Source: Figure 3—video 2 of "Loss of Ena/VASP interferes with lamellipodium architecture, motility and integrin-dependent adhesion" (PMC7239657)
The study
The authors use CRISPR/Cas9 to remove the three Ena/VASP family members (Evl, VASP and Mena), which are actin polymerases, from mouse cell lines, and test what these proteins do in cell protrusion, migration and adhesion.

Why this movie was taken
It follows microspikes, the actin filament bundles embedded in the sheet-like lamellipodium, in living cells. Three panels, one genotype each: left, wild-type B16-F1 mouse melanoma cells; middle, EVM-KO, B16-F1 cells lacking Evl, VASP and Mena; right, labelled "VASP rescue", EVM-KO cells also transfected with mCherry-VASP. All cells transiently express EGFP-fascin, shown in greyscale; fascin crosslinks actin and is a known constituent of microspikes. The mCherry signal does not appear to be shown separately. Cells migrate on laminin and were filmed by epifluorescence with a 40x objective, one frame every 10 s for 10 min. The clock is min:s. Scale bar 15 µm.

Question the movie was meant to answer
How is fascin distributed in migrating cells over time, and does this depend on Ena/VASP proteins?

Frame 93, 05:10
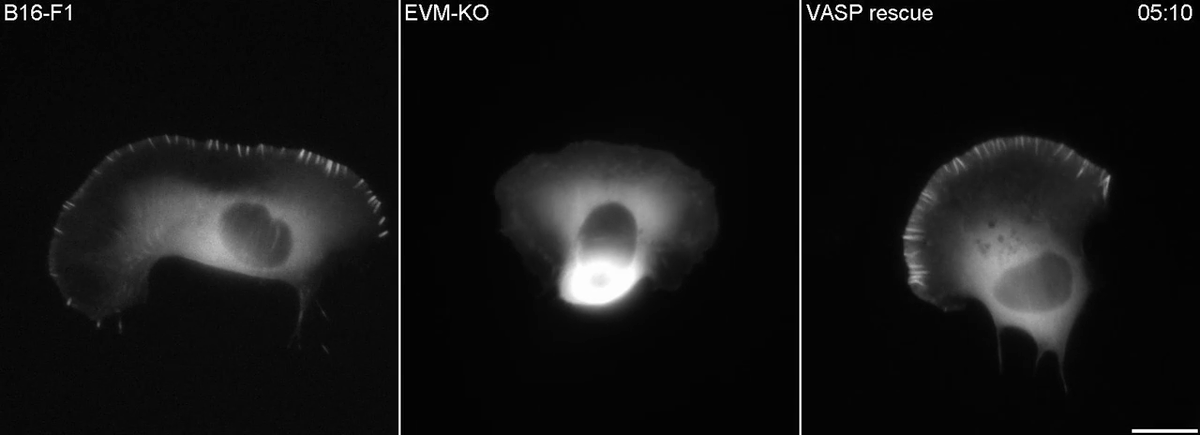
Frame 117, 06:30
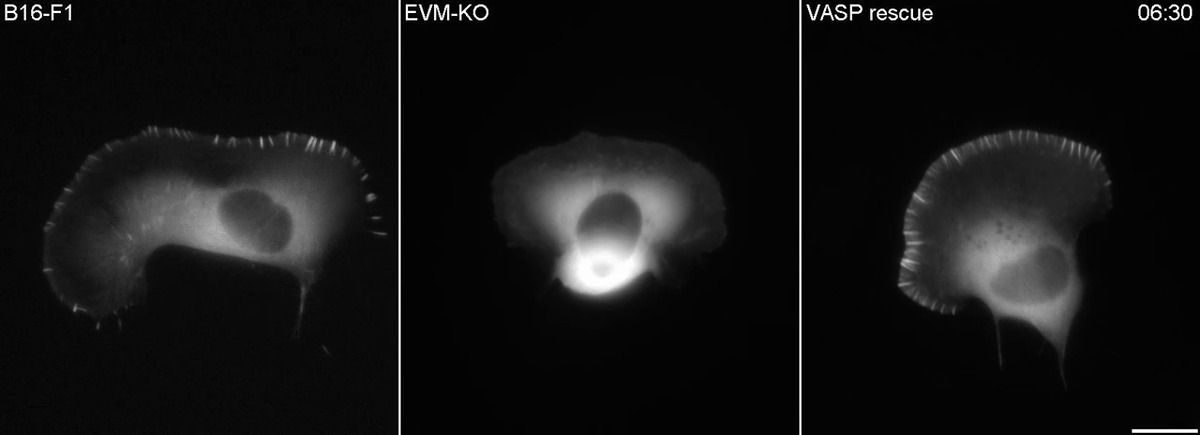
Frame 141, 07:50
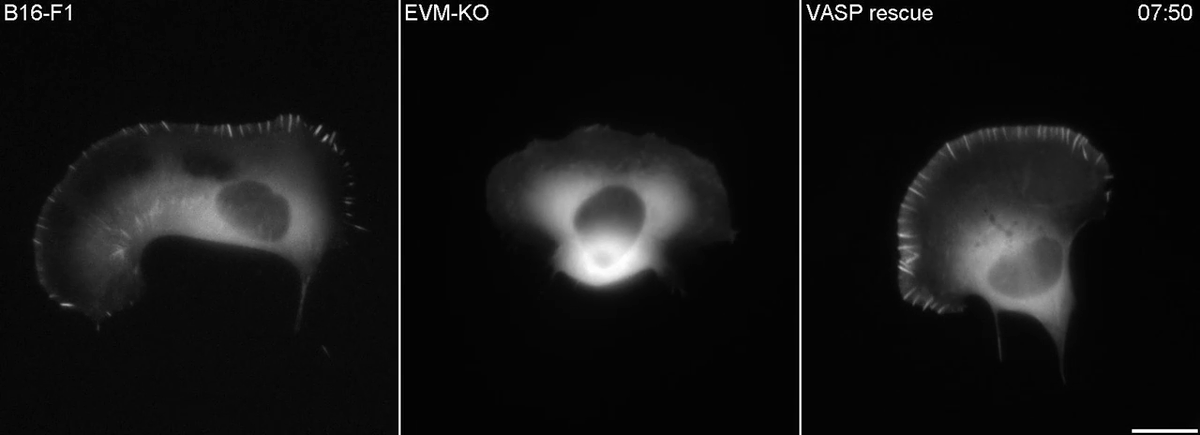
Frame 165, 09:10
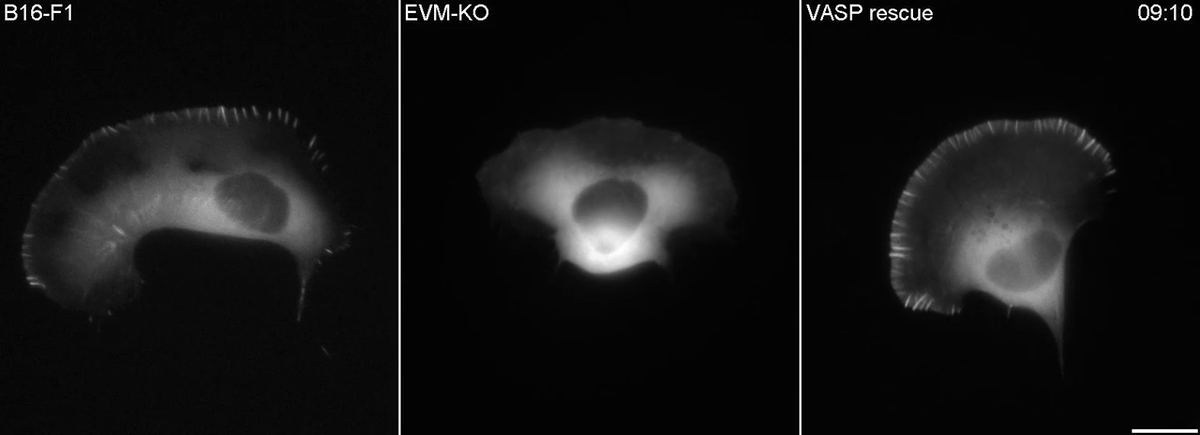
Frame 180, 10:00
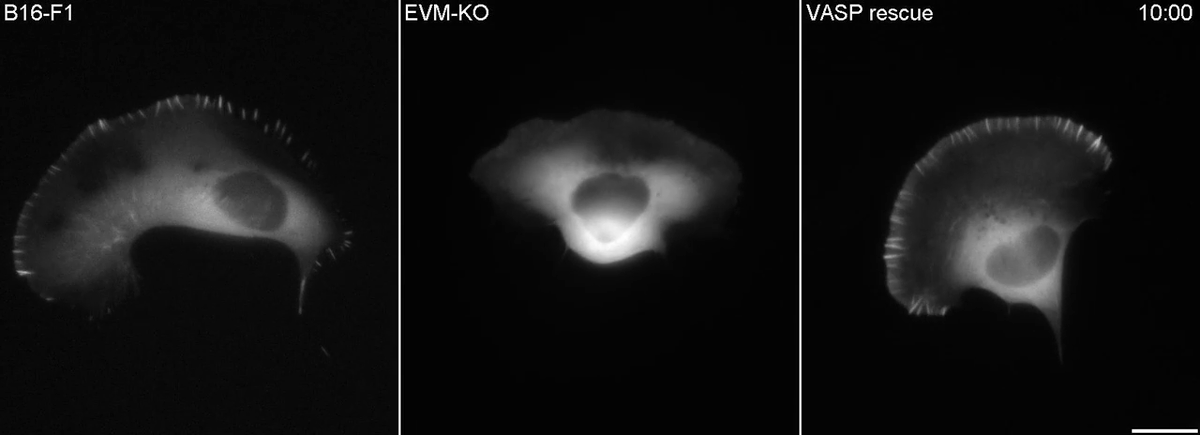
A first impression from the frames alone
Fine linear fascin-positive streaks appear at the retracting rear of the knockout, although its front makes no microspikes. Seen: from about 05:10 the close-ups show short fine streaks fanning out beside the cell body. Thin pointed remnants later trail from both rear corners, while the front margin stays without a spike array. Known: retraction fibres contain parallel actin, and fascin binds parallel filaments. Inference: EGFP-fascin in this cell can probably still decorate linear actin, so the requirement for Ena/VASP may be specific to building arrays at the protruding edge. Alternatively, these streaks are membrane tethers or folds filled with soluble EGFP-fascin.

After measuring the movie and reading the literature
Faint rear streaks in cells lacking Ena/VASP
In the one filmed melanoma cell that lacks all Ena/VASP proteins, the front makes almost no fascin spikes but the withdrawing rear shows one clear stationary streak, one or two poorer ones and some dim threads, and the movie cannot tell whether fascin is bound to actin there or just fills thicker bits of cell.

The decisive test, fascin relative to cell volume and actin, cannot be run on this movie: there is no volume or actin channel and the optics are wide-field. The nearest substitute went against the stronger reading. When wild-type rear sheet withdraws it leaves bright isolated fascin rods, one fixed in place from 05:10 to 09:10, with extra light comparable to or above the signal of the whole lamella. The remnants of the cell lacking Evl, VASP and Mena are dim, below one sheet's worth, and mostly fade within minutes.

What is seen, in one of one knockout cell carrying EGFP-fascin, is modest. There is one clear rod on the right, one or two poorer streaks on the left and thin threads at the corners. The rod is 2.0-2.5 µm long, present at 12 consecutive time points and about 50% above its surroundings at best. It stands out from sheet texture, ranking first of about 150-165 ridges at 6 of those 12 points. It stays put while the body behind it moves 3.8 µm. No focus step accounts for it. Meanwhile the knockout front has 0-6 edge peaks, against 15-33 in the wild-type cell and 17-27 in the rescue cell.

Fixed streaks in a withdrawing sheet and threads drawn out at corners are what a detaching rear leaves. A second knockout cell, labelled for F-actin, shows 5-9 rear spikes, and a third, in phase contrast, a tail. So rear fibres occur in both other knockout cells I looked at, though neither shows fascin. I give the rear-detachment reading about 80%.

Whether fascin is bound in the rod is untested. Its extra light is no more than that of one adjacent thin sheet, so a ridge of cytoplasm would do. Straightness and brief brightening favour a bundle. I put binding at about 35%.

The paper does not mention these streaks. It says the mutant 'virtually lacked fascin-containing bundles', and its fixed fascin images show no clear rear streaks. It already reports that knockout cells make filopodia under CK666 or active mDia2 but no microspikes, and a later paper finds filopodia in cells lacking Ena/VASP and capping protein. The general inference, that front microspikes need Ena/VASP while linear bundles elsewhere need not, is thus in print. Only the fascin label at the rear of one cell is left as new, with binding unproven. Low interest.

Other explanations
(a) Membrane fold, ridge or tether filled with soluble EGFP-fascin, about 45%: brightness budget and dim remnants fit, very bright body, no volume marker; against: straight, stationary, resolution-limited rod. (b) Fascin at a stress-fibre or adhesion end, about 15%: stationary, and fascin is reviewed there; against: mean vinculin adhesion in EVM-KO is about 0.52 µm long versus 2.0-2.5 µm here; no marker. (c) A residual true microspike left behind, about 10%, overlapping the bundle reading: wild type clearly does this; against: paper's KO microspikes are about 1 per cell and 1.2 µm, and no precursor at an edge was tracked. (d) Refocus, saturation or compression artefact, about 5%: no step in focus proxies, persists through 12 time points; but there is a slow upward drift in sharpness. (e) Uncovering as body glare recedes: contributes (local base falls 41 to 27 between 04:30 and 05:00), yet absolute excess rises from about 9 to 16 levels from 05:10 to 05:20 at nearly constant base. Rivals a-c split the detachment class; d-e are about the signal.

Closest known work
Nearest: PMC7239657 (source, opened): same cells; filopodia persist without Ena/VASP while microspikes do not; rear fascin not described. PMC10047565 (opened, passages): B16-F1 cells lacking Ena/VASP and capping protein still form numerous phalloidin-stained filopodia of 2.2 µm with MyoX and FMNL2/3 at tips, and fascin is named as a possible bundler; this is the same principle, in filopodia rather than at the rear and without a fascin image in the passages read. PMC7698196 (opened, review): fascin localises to filopodia, microspikes, stress fibres and focal adhesions; nothing on Ena/VASP-null rear fibres in the passages read. PMC4167701 (not opened): filopodia-shaft adhesions. Actin in retraction fibres is recalled knowledge, not retrieved. Left as new: only the fascin label in rear structures of one Ena/VASP-null cell, with binding unproven.

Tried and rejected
Hessian rod counter for all panels failed its positive control (0-2 wild-type front rods where dozens are visible), so its counts and ratios are discarded and replaced by the edge-profile count. My earlier statement that wild type and rescue leave 'the same kind of remnants' is withdrawn: wild-type remnants are brighter and longer-lasting; rescue remnants were not measured. Refocus as cause of the 05:20 step is rejected, though a slow sharpness drift exists. Left-streak tracking after 05:50, right-streak tracking after 06:30, and the late 'right rod window' readings in a check (from 07:10) are discarded because they catch the body's corner cone. No bundle-to-volume ratio is possible.

